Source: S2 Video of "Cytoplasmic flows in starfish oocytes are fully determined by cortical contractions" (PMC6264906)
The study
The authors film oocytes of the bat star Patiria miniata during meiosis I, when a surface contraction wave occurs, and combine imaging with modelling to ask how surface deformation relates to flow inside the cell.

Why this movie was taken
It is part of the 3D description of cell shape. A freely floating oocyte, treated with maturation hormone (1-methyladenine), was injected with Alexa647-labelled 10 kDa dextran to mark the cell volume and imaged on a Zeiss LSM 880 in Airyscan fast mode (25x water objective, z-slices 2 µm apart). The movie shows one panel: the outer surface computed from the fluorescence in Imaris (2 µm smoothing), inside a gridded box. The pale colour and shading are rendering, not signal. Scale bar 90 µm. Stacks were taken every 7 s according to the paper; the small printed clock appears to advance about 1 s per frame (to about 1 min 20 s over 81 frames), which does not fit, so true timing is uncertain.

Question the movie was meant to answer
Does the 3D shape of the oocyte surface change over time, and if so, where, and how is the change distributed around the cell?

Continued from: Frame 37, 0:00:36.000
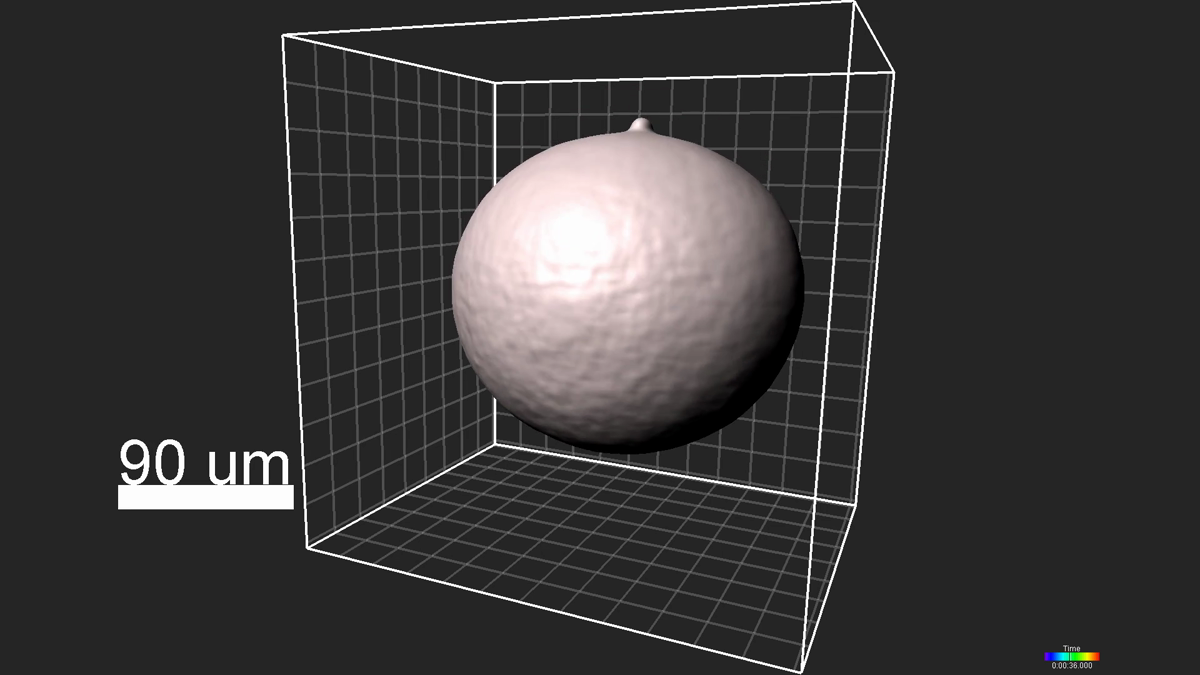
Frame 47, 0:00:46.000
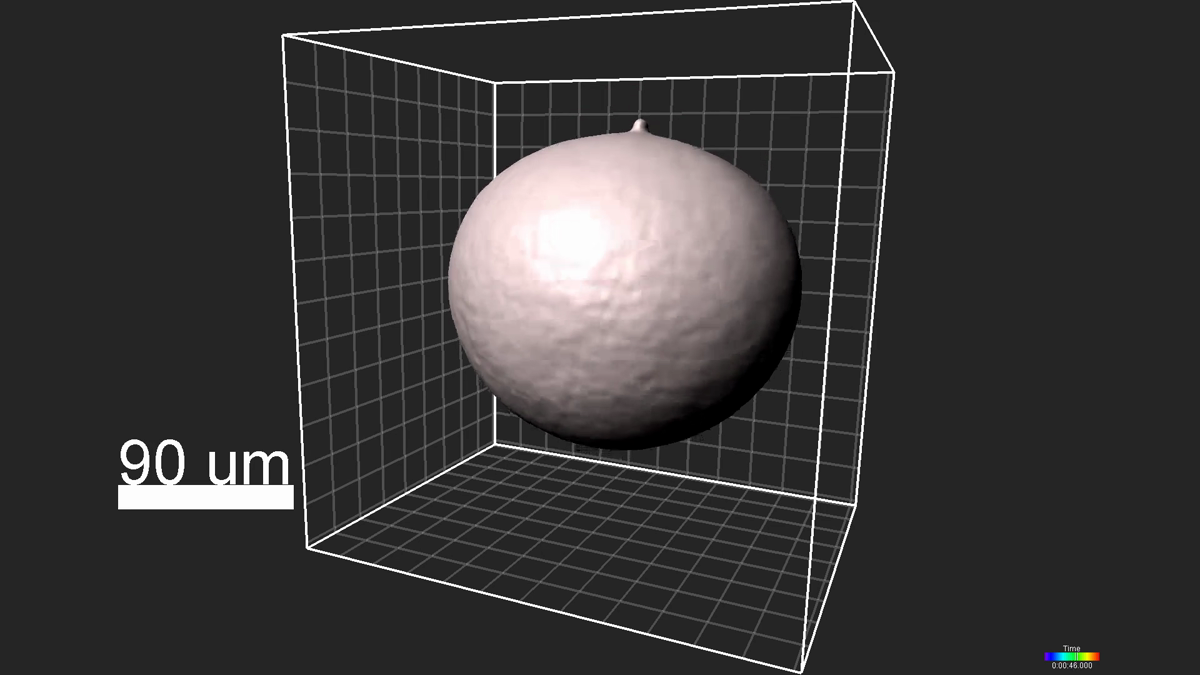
The oocyte's animal-half contraction has now run most of its course: the flattening slows, then stops. Early in the interval the cap around the bump recedes another 3 to 4 µm while the vegetal pole moves out only about 1 µm. Length then holds steady, and width barely changes throughout. The later return of the cap is mostly drift, since the vegetal side shifts with it by about 3 µm and the body stays flattened.

Cortical tension has probably reached a temporary balance with cytoplasmic pressure, so little net volume should be moving between the poles. There is no recovery toward round yet, so animal tension probably persists. The flanks of the cap stay straight and one shoulder becomes more angular, perhaps marking the edge of the tense region.

The bump keeps its height but its tip becomes slimmer, while its base remains flared. A tightening ring could do this, but the change is near the smoothing limit and no closed neck is resolved, so polar body cytokinesis remains unproven.

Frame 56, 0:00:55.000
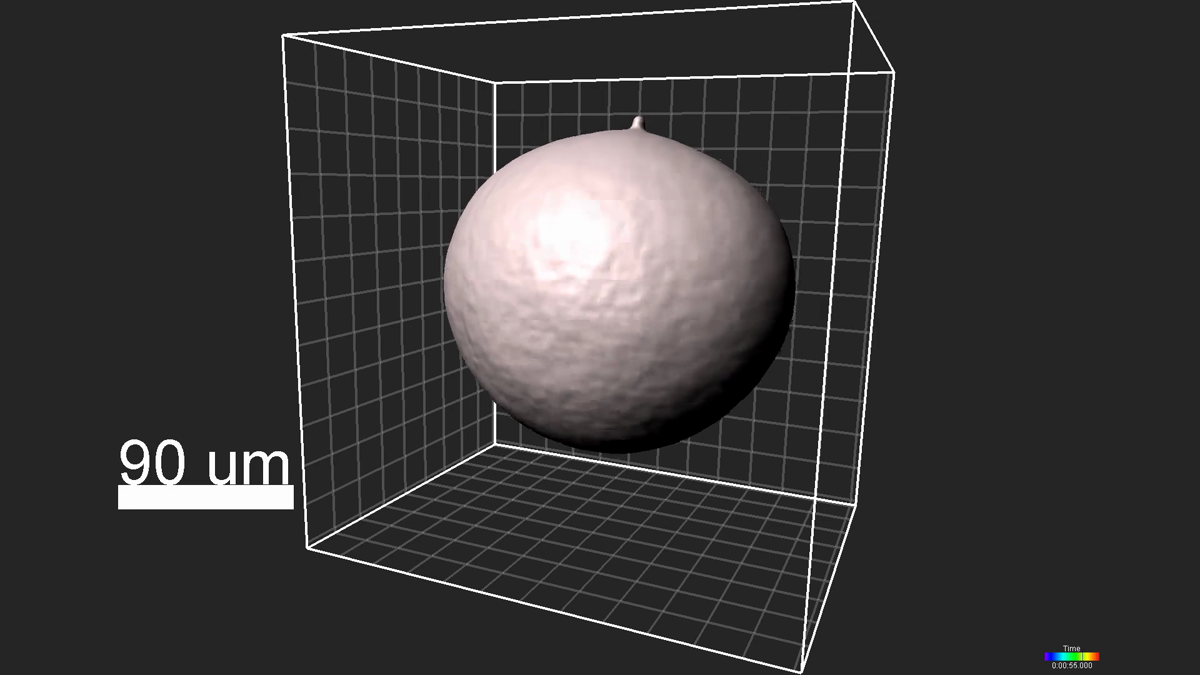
The oocyte has begun a slow recovery from its flattening, probably because tension in the animal cortex is easing. The animal cap moves out by 1 to 2 µm and the vegetal side by about 2 µm in the opposite direction, so the body lengthens by roughly 3 µm, mostly early in the interval. Drift cannot move both ends outward. Width stays steady and then falls by perhaps 1 µm, leaving the cell about 8% wider than long, so recovery is only partial. As cortical tension evens out, cytoplasm probably returns toward the poles, though a slight roll could contribute.

The cap does not regain a smooth dome: its surface rises toward the bump and is slightly concave on one flank, so the cortex there may still be held or pulled in locally. The bump keeps its height of 6 to 7 µm and becomes a slimmer peg. That supports a persistent polar body protrusion rather than a bleb, but no closed neck is resolved.

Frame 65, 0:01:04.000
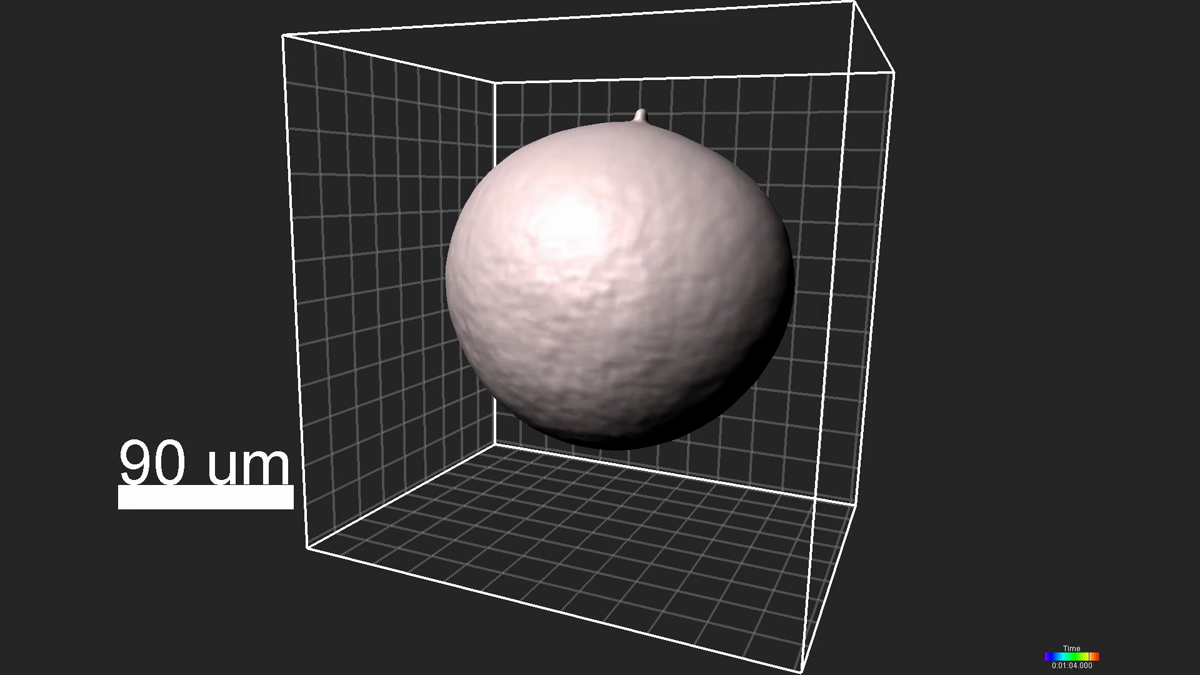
The oocyte continues its slow return toward round, probably because tension in the animal cortex is still easing and cytoplasm is moving back beneath the cap. The animal cap moves out by about 4 to 5 µm, mostly in the second half of the interval. The vegetal side shifts the same way by about 2 µm, so part of this is drift, but the body still gains roughly 3 µm in length. Width falls by about 1 µm, leaving the cell about 6% wider than long.

Recovery is uneven: one flank of the cap fills into a rounder dome, while the other still slopes rather straight from the bump. Cortical tension may be relaxing unequally around the pole, though a slight roll could look similar.

The bump rides outward with the cap and keeps its height of 6 to 7 µm. Its persistence while the cap relaxes suggests that residual cap tension alone does not hold it up, as expected for a forming polar body. Its base remains broad, so closure is still not shown.

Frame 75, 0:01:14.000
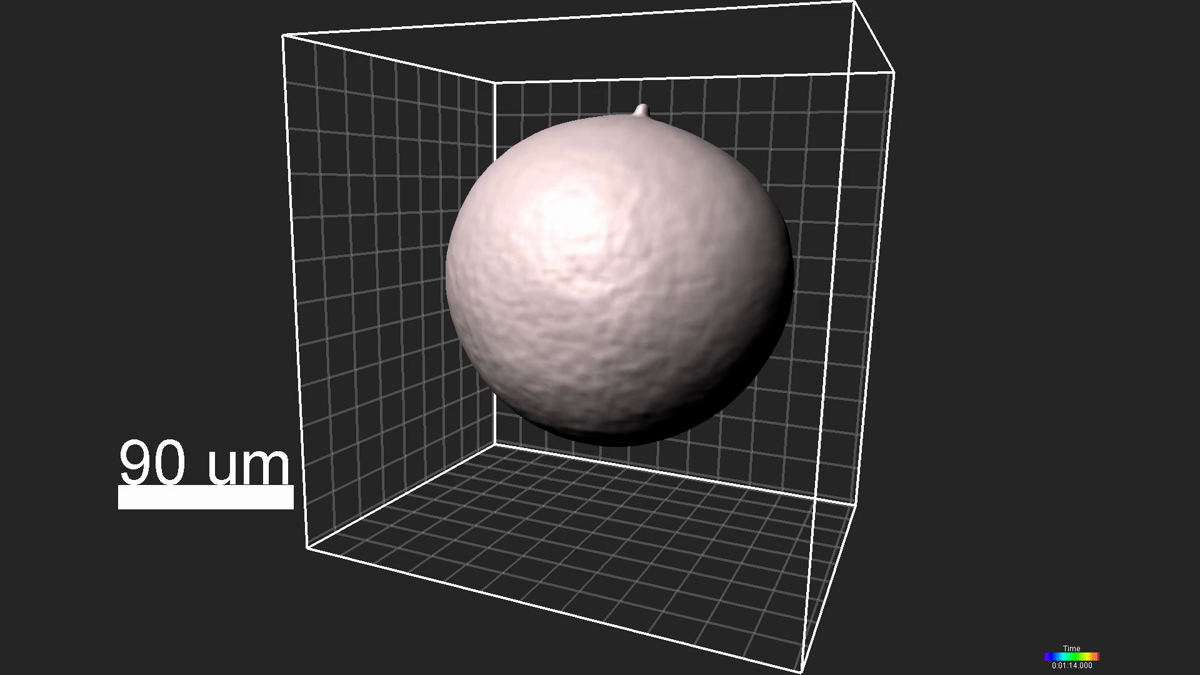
The oocyte's recovery toward round is slowing as its cortex probably approaches a steady tension. The animal cap moves out by about 3 µm and the vegetal side follows by 1 to 2 µm, so at least half of this is drift. The body gains only about 2 µm in length, mostly early in the interval, and then nearly holds. Width barely changes, leaving the cell about 5% wider than long.

Recovery stays unequal around the pole. The flank that had already begun to dome fills out further and is now nearly as curved as a sphere, while the flank on the shaded side still slopes rather straight from the bump. Tension may persist longer in that part of the cap, or this oocyte may simply rest with a flatter side there, as its opening outline also had a flat shoulder beside the apex. A slight roll is not excluded.

The bump stays a slim peg about 6 to 7 µm tall and rides with the cap. Its stability after the large deformation fits a polar body protrusion. Because dextran trapped in a sealed polar body would still be rendered, continuity of this smoothed surface cannot show whether cytokinesis is complete. Fine ripples persist on the vegetal half but remain too close to the smoothing limit to interpret.

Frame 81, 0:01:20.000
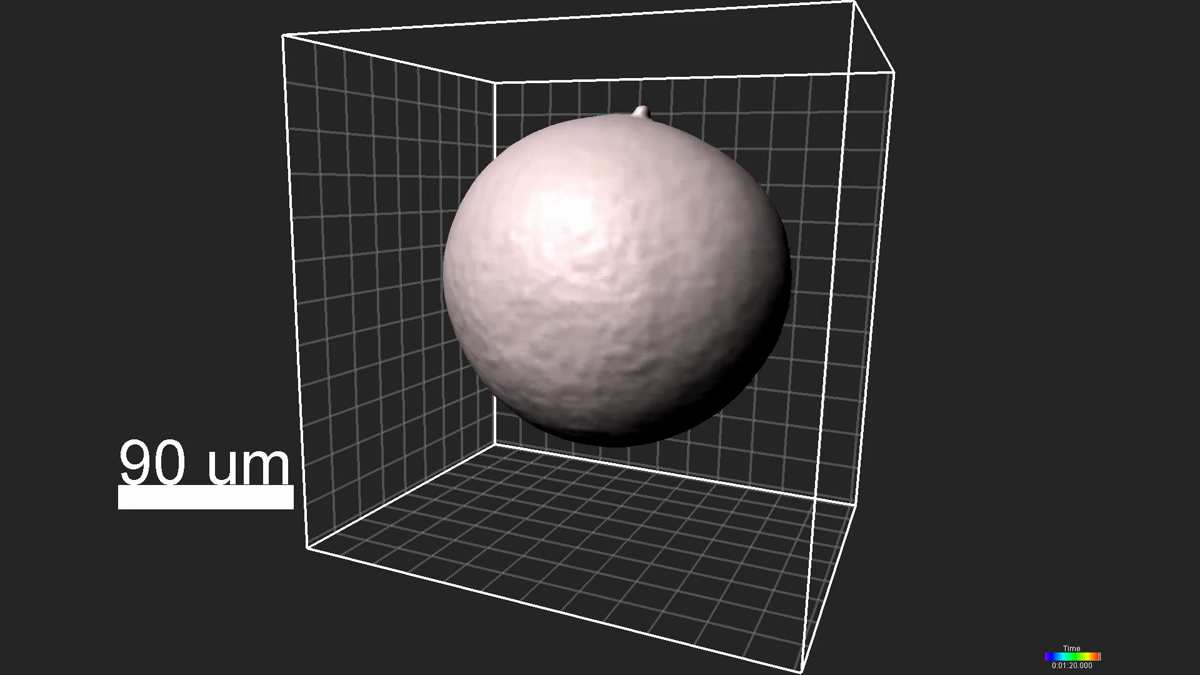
The oocyte has almost stopped changing shape, so its cortical tension is probably close to balance with cytoplasmic pressure. Length and width hold within about 1 µm, leaving the body about 5% wider than long, and the remaining movement is a sideways drift of about 1 µm. Little net cytoplasm should therefore be passing between the poles. These proportions match those at the start, and a flat shoulder again lies beside the pole on the same side as then, so the wave's deformation has been largely reversible.

The putative polar body protrusion persists but looks slightly shorter and blunter, by perhaps 1 µm, which is near the smoothing limit. It shows no clear sign of retraction or pinching off.

Across the movie, flattening appeared in turn near the vegetal pole, around the equator and over the animal cap. The oocyte accordingly elongated, then shortened as the bump emerged, then recovered. This sequence fits a surface contraction wave that travelled from the vegetal to the animal pole, seen here through its effect on the outline rather than through any label of contraction.

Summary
The bat star oocyte's actomyosin cortex encloses nearly incompressible cytoplasm, so uneven tension should change shape and move cytoplasm. From other work, falling Cdk1-cyclin B activity triggers a Rho-myosin band that flattens the cortex from the vegetal to the animal pole, arriving as the first polar body forms (PMC5636809).

Here the oocyte began about 4% wider than long, with a blunt apex, a flat shoulder beside it and a straight flank near the opposite pole. From about 12 to 23 s that far flank rounded up and both equatorial flanks flattened, so the cell lengthened along the apex axis and narrowed. A bump emerged at the apex by 27 s, which marks the likely animal pole. From 27 to about 42 s the equator rounded up again and the cap around the bump flattened, until the body was about 10% wider than long. It then held, recovered by 1:14, and nearly stopped changing by 1:20, with the proportions it had at the start. At 7 s per stack the movie would span about 9 minutes and the flattening would travel roughly 50 to 70 µm/min, near the published 42 ± 8 µm/min (PMC5636809). The printed seconds would make it several times too fast, so they probably just count frames.

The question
Yes, the oocyte's surface changes shape, and the change moves around the cell. Flattening is seen in turn near the vegetal pole (most clearly on one flank), around the equator on both flanks, and over the animal cap. The pole-to-pole length varies by about 11% and the width in view by about 3%. Measured from the cell's centre, both poles move in and out by 7 to 8 µm, so displacement is shared. The animal cap changes curvature most, and the vegetal cap flattens less. Part of the cap's apparent retreat is a shift of the whole floating cell. The band is subtle and read only in profile, the hidden face is never shown, and neither myosin nor cytoplasmic flow is measured in this movie.

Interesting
1. The oocyte has an apex at 0 s where the bump later emerges. The authors' fluorescence rendering of the same cell shows a bright dextran pool that keeps pointing to that pole, so a large roll in the plane of view is unlikely. The animal pole may already be mechanically distinct, perhaps through spindle anchoring. Confidence is moderate. Labelling the spindle and cortex from before the wave would test it.

2. The bump forms by 27 s, while flattening is still at the equator, and keeps its height as the cap contracts and recovers. Its outgrowth and the wave may therefore be separately controlled. This agrees with other work, in which weakening or strengthening the wave did not change the size of the protrusion, although weakening it prevented pinching off (PMC5636809). In the same study's blebbistatin movie a small polar body bulge also appears although the outline barely changes. I am fairly confident of the order and of the bump being a polar body, but not of its closure. Imaging membrane, Rho and chromosomes would test that.

3. The width in view barely grows as the animal-vegetal axis shortens, and a body symmetric about that axis with these dimensions would lose about 5% of its volume. Volume may move into the shoulders or the depth axis, so deformation may not be symmetric. One side of the animal cap also stays flatter than the other. Confidence is low from one view. Full 3D meshes aligned to the animal pole would measure volume and symmetry.

